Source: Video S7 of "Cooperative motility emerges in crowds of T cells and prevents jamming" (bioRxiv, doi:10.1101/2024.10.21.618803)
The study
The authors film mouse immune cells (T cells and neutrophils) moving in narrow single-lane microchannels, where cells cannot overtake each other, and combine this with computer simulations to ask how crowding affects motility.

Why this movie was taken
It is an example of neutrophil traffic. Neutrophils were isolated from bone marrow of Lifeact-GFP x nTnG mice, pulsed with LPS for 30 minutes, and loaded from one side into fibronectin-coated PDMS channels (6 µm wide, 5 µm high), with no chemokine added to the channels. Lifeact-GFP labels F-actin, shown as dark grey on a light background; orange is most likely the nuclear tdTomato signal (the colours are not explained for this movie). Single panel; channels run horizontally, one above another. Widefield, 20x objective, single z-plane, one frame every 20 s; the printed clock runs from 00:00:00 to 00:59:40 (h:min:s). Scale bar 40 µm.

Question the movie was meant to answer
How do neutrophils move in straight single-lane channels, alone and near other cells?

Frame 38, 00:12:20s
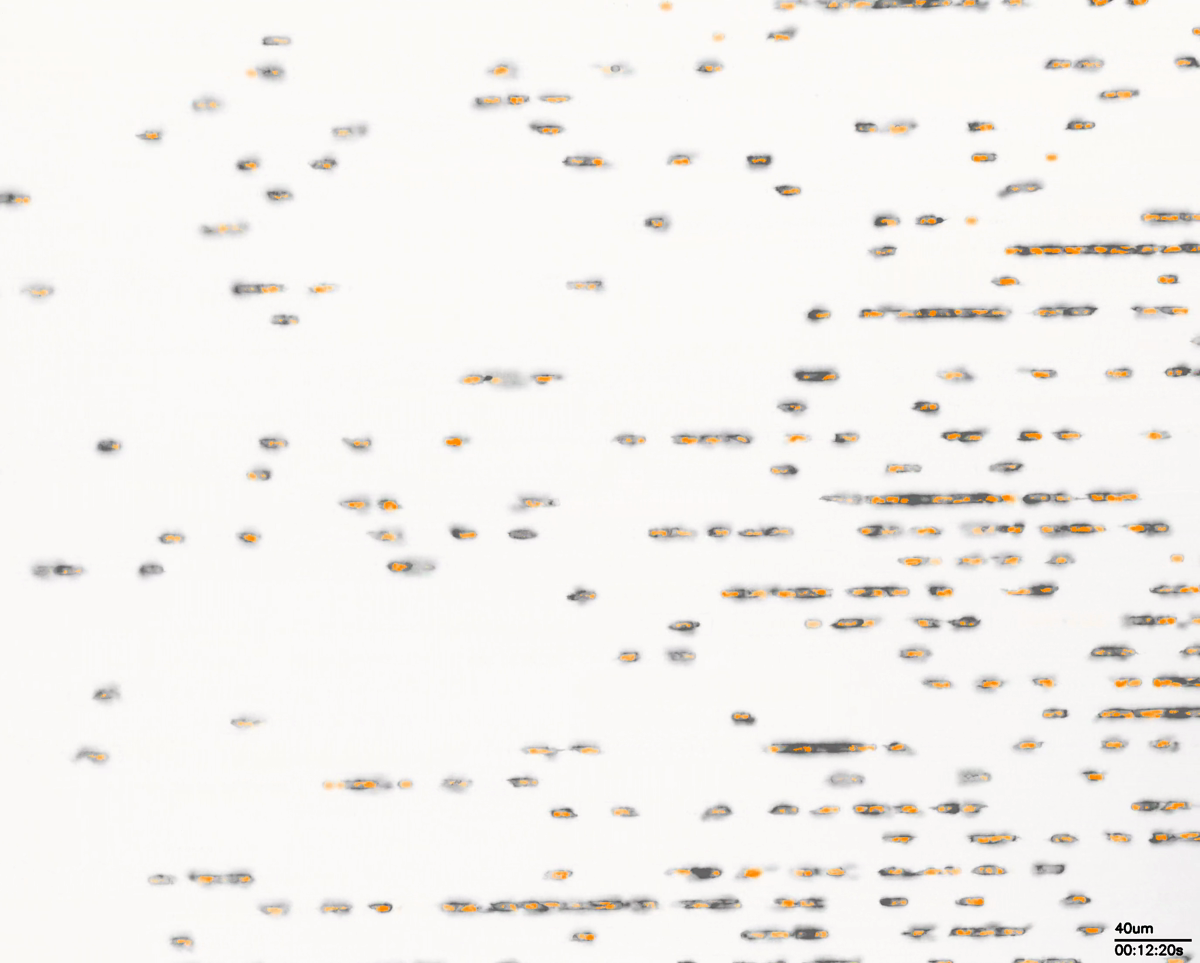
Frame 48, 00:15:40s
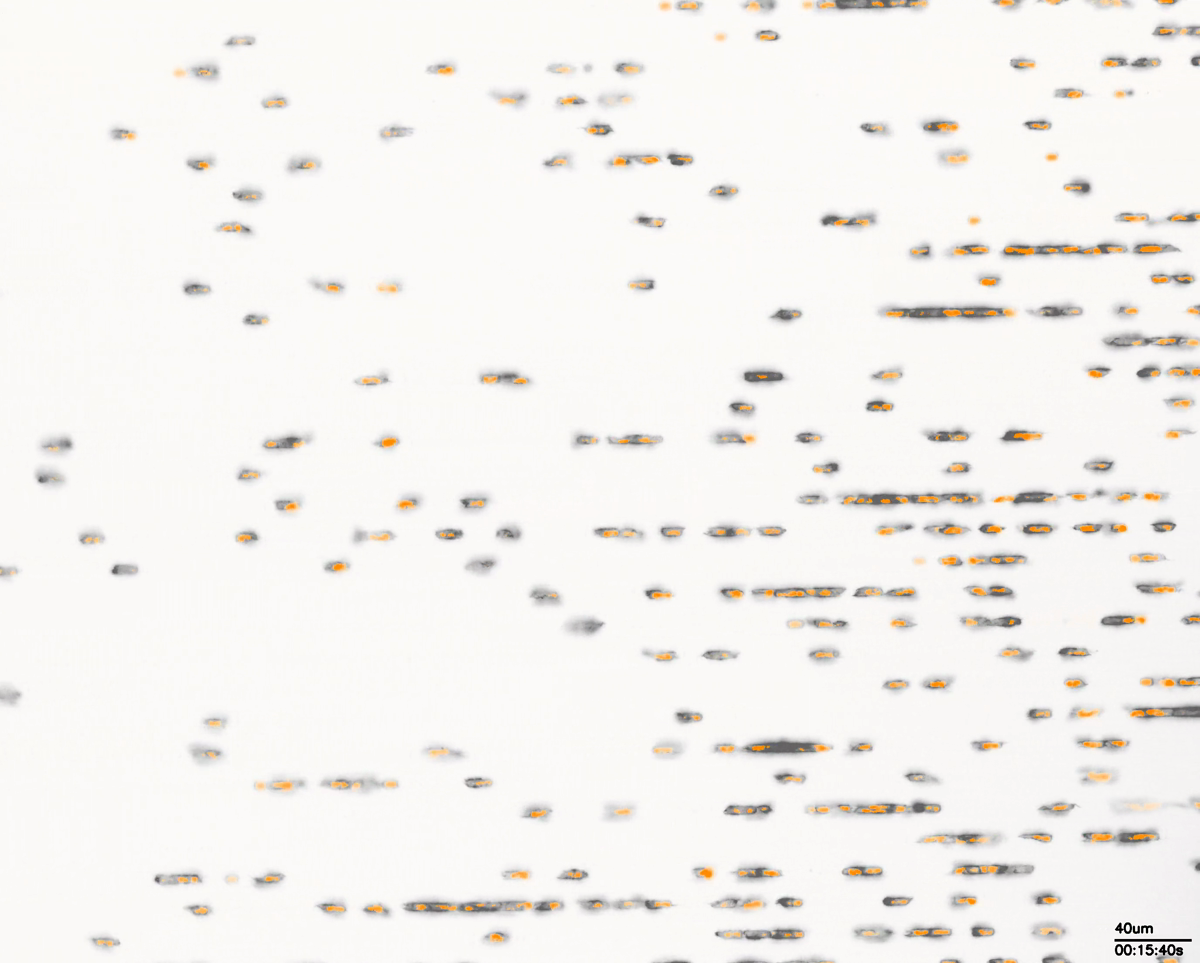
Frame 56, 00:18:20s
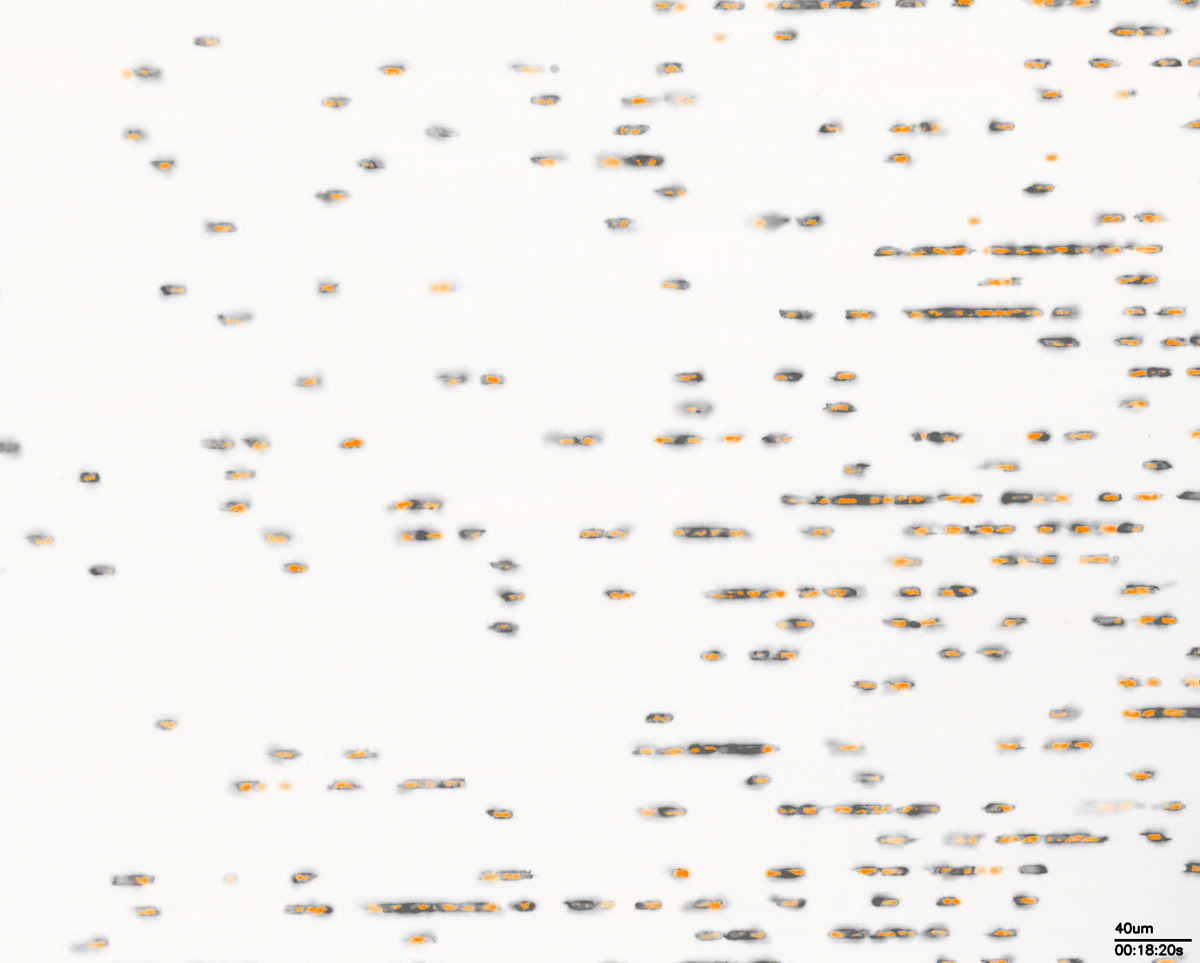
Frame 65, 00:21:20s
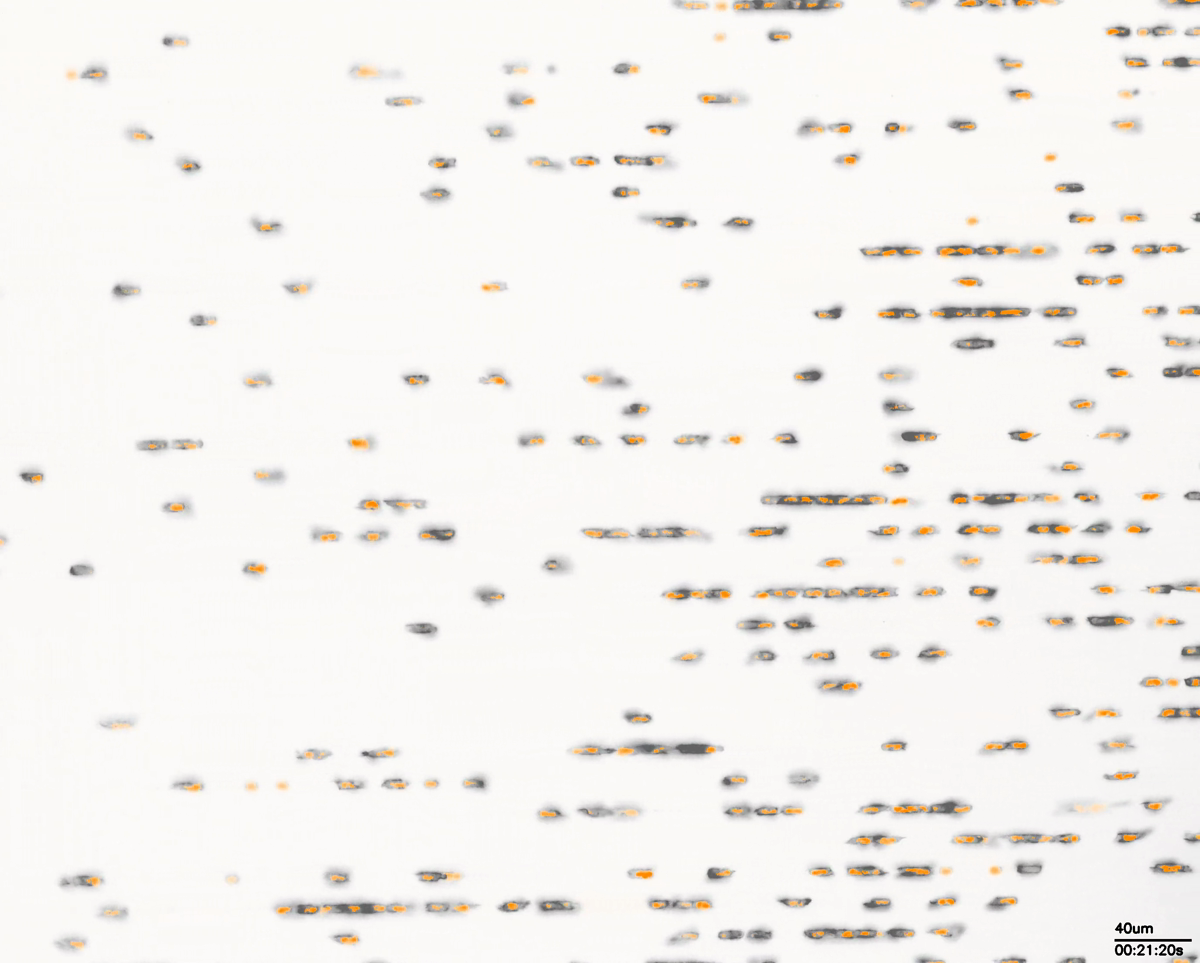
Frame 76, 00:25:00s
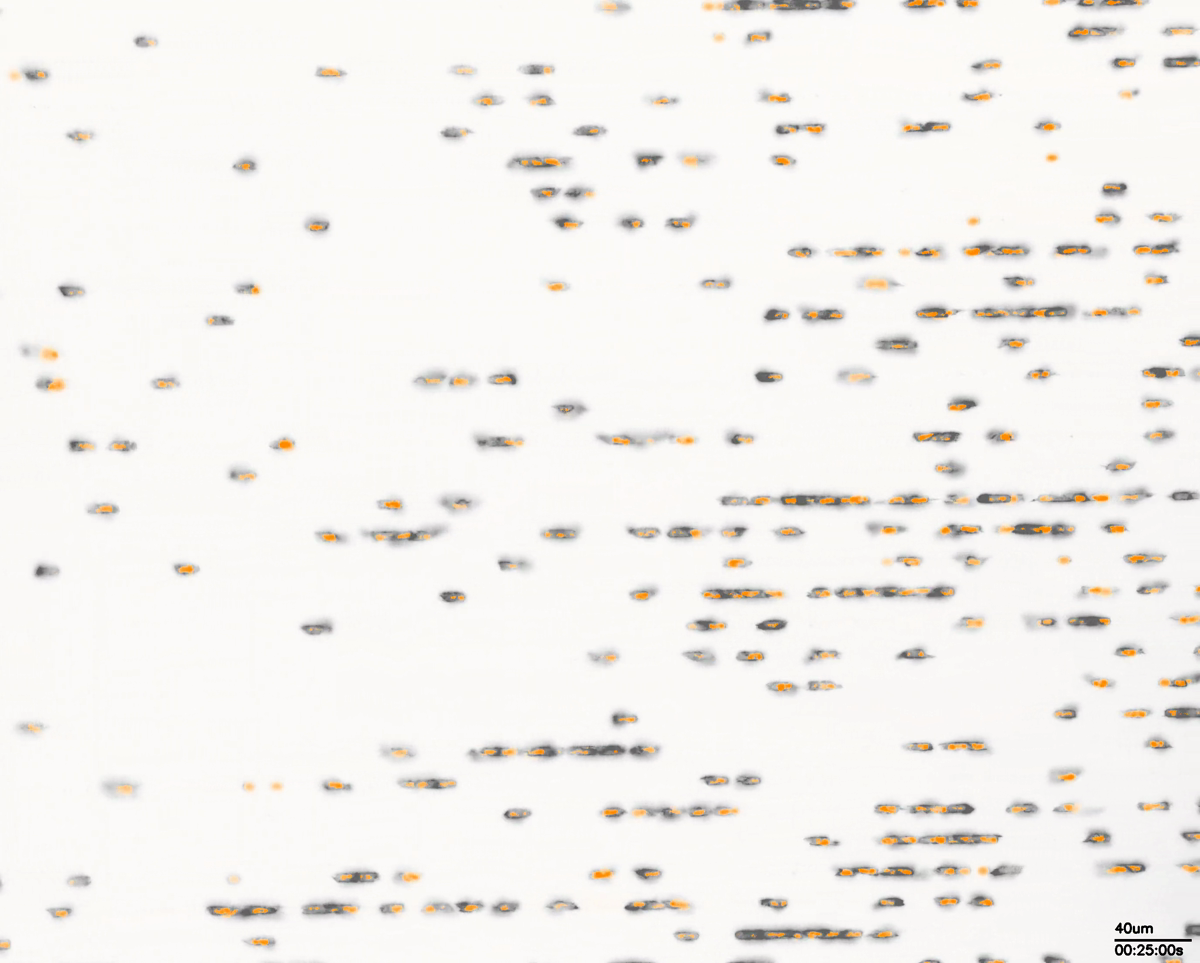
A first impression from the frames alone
Neutrophils change places in lanes described as single file. Seen: in at least nine meetings, cells of different brightness touch, overlap for under a minute to about two minutes, and separate in the opposite order, usually keeping their direction. The background says cells cannot overtake. Inference: a small, deformable neutrophil may leave enough of the 6 x 5 µm section free (corners, or above and below) for another to slip by. If passing is common, single-file models would miscount reversals, because a bounce and a pass look alike for identical cells.

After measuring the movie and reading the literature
Some neutrophils pass each other in single-lane channels
In channels only 6 by 5 micrometres, meant to stop cells overtaking, about 12 of 52 scored neutrophil meetings in one movie ended with the two cells in the opposite order, while 20 kept their order and 20 could not be decided.

The study uses lanes meant to be too narrow for overtaking. In this one neutrophil movie, most meetings that can be read obey that rule, but some do not.

Each lane was straightened and drawn as position against time. Cells with distinct nuclear or Lifeact brightness can be followed through contacts. In lane 18 (frames 34-39) a bright cell covers a pale one and leaves on the other side; in lane 12 a bright-nucleus cell runs through two dimmer cells in turn.

A tracker listed meetings in which two cells merged and two separated, and brightness before and after was used to ask which order fitted better. Of 52 meetings, 12 fitted exchange, 20 kept order and 20 could not be decided, against 0.5% false exchange in pairs that never met. Eight of the 12 also convince by eye; four are weak. Doubling the noise covariance leaves eight; noise estimated across contacts gives 14.

One result speaks against frequent passing: the easiest pairs to tell apart exchanged in 0 of 8 resolved meetings, against 12 of 24 for the others. Some of the eight are probably the same pair meeting again, but the fraction should not be taken as a rate. The reader's windows fare unevenly: two hold convincing cases, one a weak case, one none. Both cells kept direction in only 6 of 14.

Repetition is missing. Video S8, two short neutrophil crops, shows no exchange. T cells in Video S1 show no evident crossing in nine lanes, but only two meetings could be scored; the two T cell pairs in Video S4 keep order.

Exchange of order is what is seen. How the cells fit is untested: sideways offset and focus did not separate passes from bounces, and channels locally larger than stated remain possible. Faster two-dye imaging with cross-sections would decide.

The paper says the lanes prevent overtaking and does not report passing in the text, Fig. 6, Figs S6-S8 or Tables S1-S2. It describes short contacts and faster cells turning away. A pass tracked as fixed order would look like a chaser turning away, but tracks were made by hand and may be right. I had read the front cell's turn as a mechanism; separation forces one cell to turn, so I withdraw that.

The nearest work opened describes rare walk-past on open stripes (1.6%). What is left as new is passing by neutrophils in closed, nominally single-file channels, in one movie. It matters mainly as a caution.

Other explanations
(1) Bounces misread because brightness changes with focus or contact. For: nuclei pale and recover with focus; 0 of 8 in the highest-contrast bin; 12 falls to 8 with doubled covariance. Against: contact-derived noise still gives 14; several agree in both channels; strips show one cell covering then leaving the other. Explains some of the four weak cases; all cases, about 0.06. (2) Channels locally larger or delaminated. For: 3 of the 12 are in lane 12. Against: eight lanes, cells stay on axis. Not excluded, about 0.2; then the exchange is real but the geometry is not as stated. (3) Debris or a dead nucleus as partner: free orange bodies are walked over (lanes 1, 7, 18), but listed pairs both carry Lifeact and move; about 0.02. (4) Neighbouring-lane or linking error: lanes are 31 px apart; about 0.01.

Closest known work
Nearest opened: PMC5161303, a model of cell collisions on micropatterned stripes, citing walk-past in 1.6% of neural crest collisions (73.3% reversal, 25.1% sticking). Same: cells on a one-dimensional path swap order. Left as new: it is seen in neutrophils inside closed channels chosen to be single-file. PMC12140350 (opened for search words): neutrophils under a deformable interface; passages returned do not describe passing. PMC6510777 (opened for search words): T cells packed in microchannels; passages returned do not describe overtaking. PMC3773336 (not opened, listed): stripe collision assay. The search covers PubMed Central titles and abstracts only.

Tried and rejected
Front cell turning as a mechanism of passing: withdrawn, because the geometry of separation forces one cell to turn. Side-by-side or over/under: no support. Degree of overlap: merged length/sum 0.69 vs 0.73, p=0.03 uncorrected among nine tests, not used. Head-on versus same-direction: 6 and 4 exchanges among the resolved, too few to compare. First noise model (15 of 60) replaced by the stricter one: one was a single-frame touch and two fell below LLR 5. High-contrast pairs: 0 of 8, against. T cell automatic control: underpowered, 2 events.

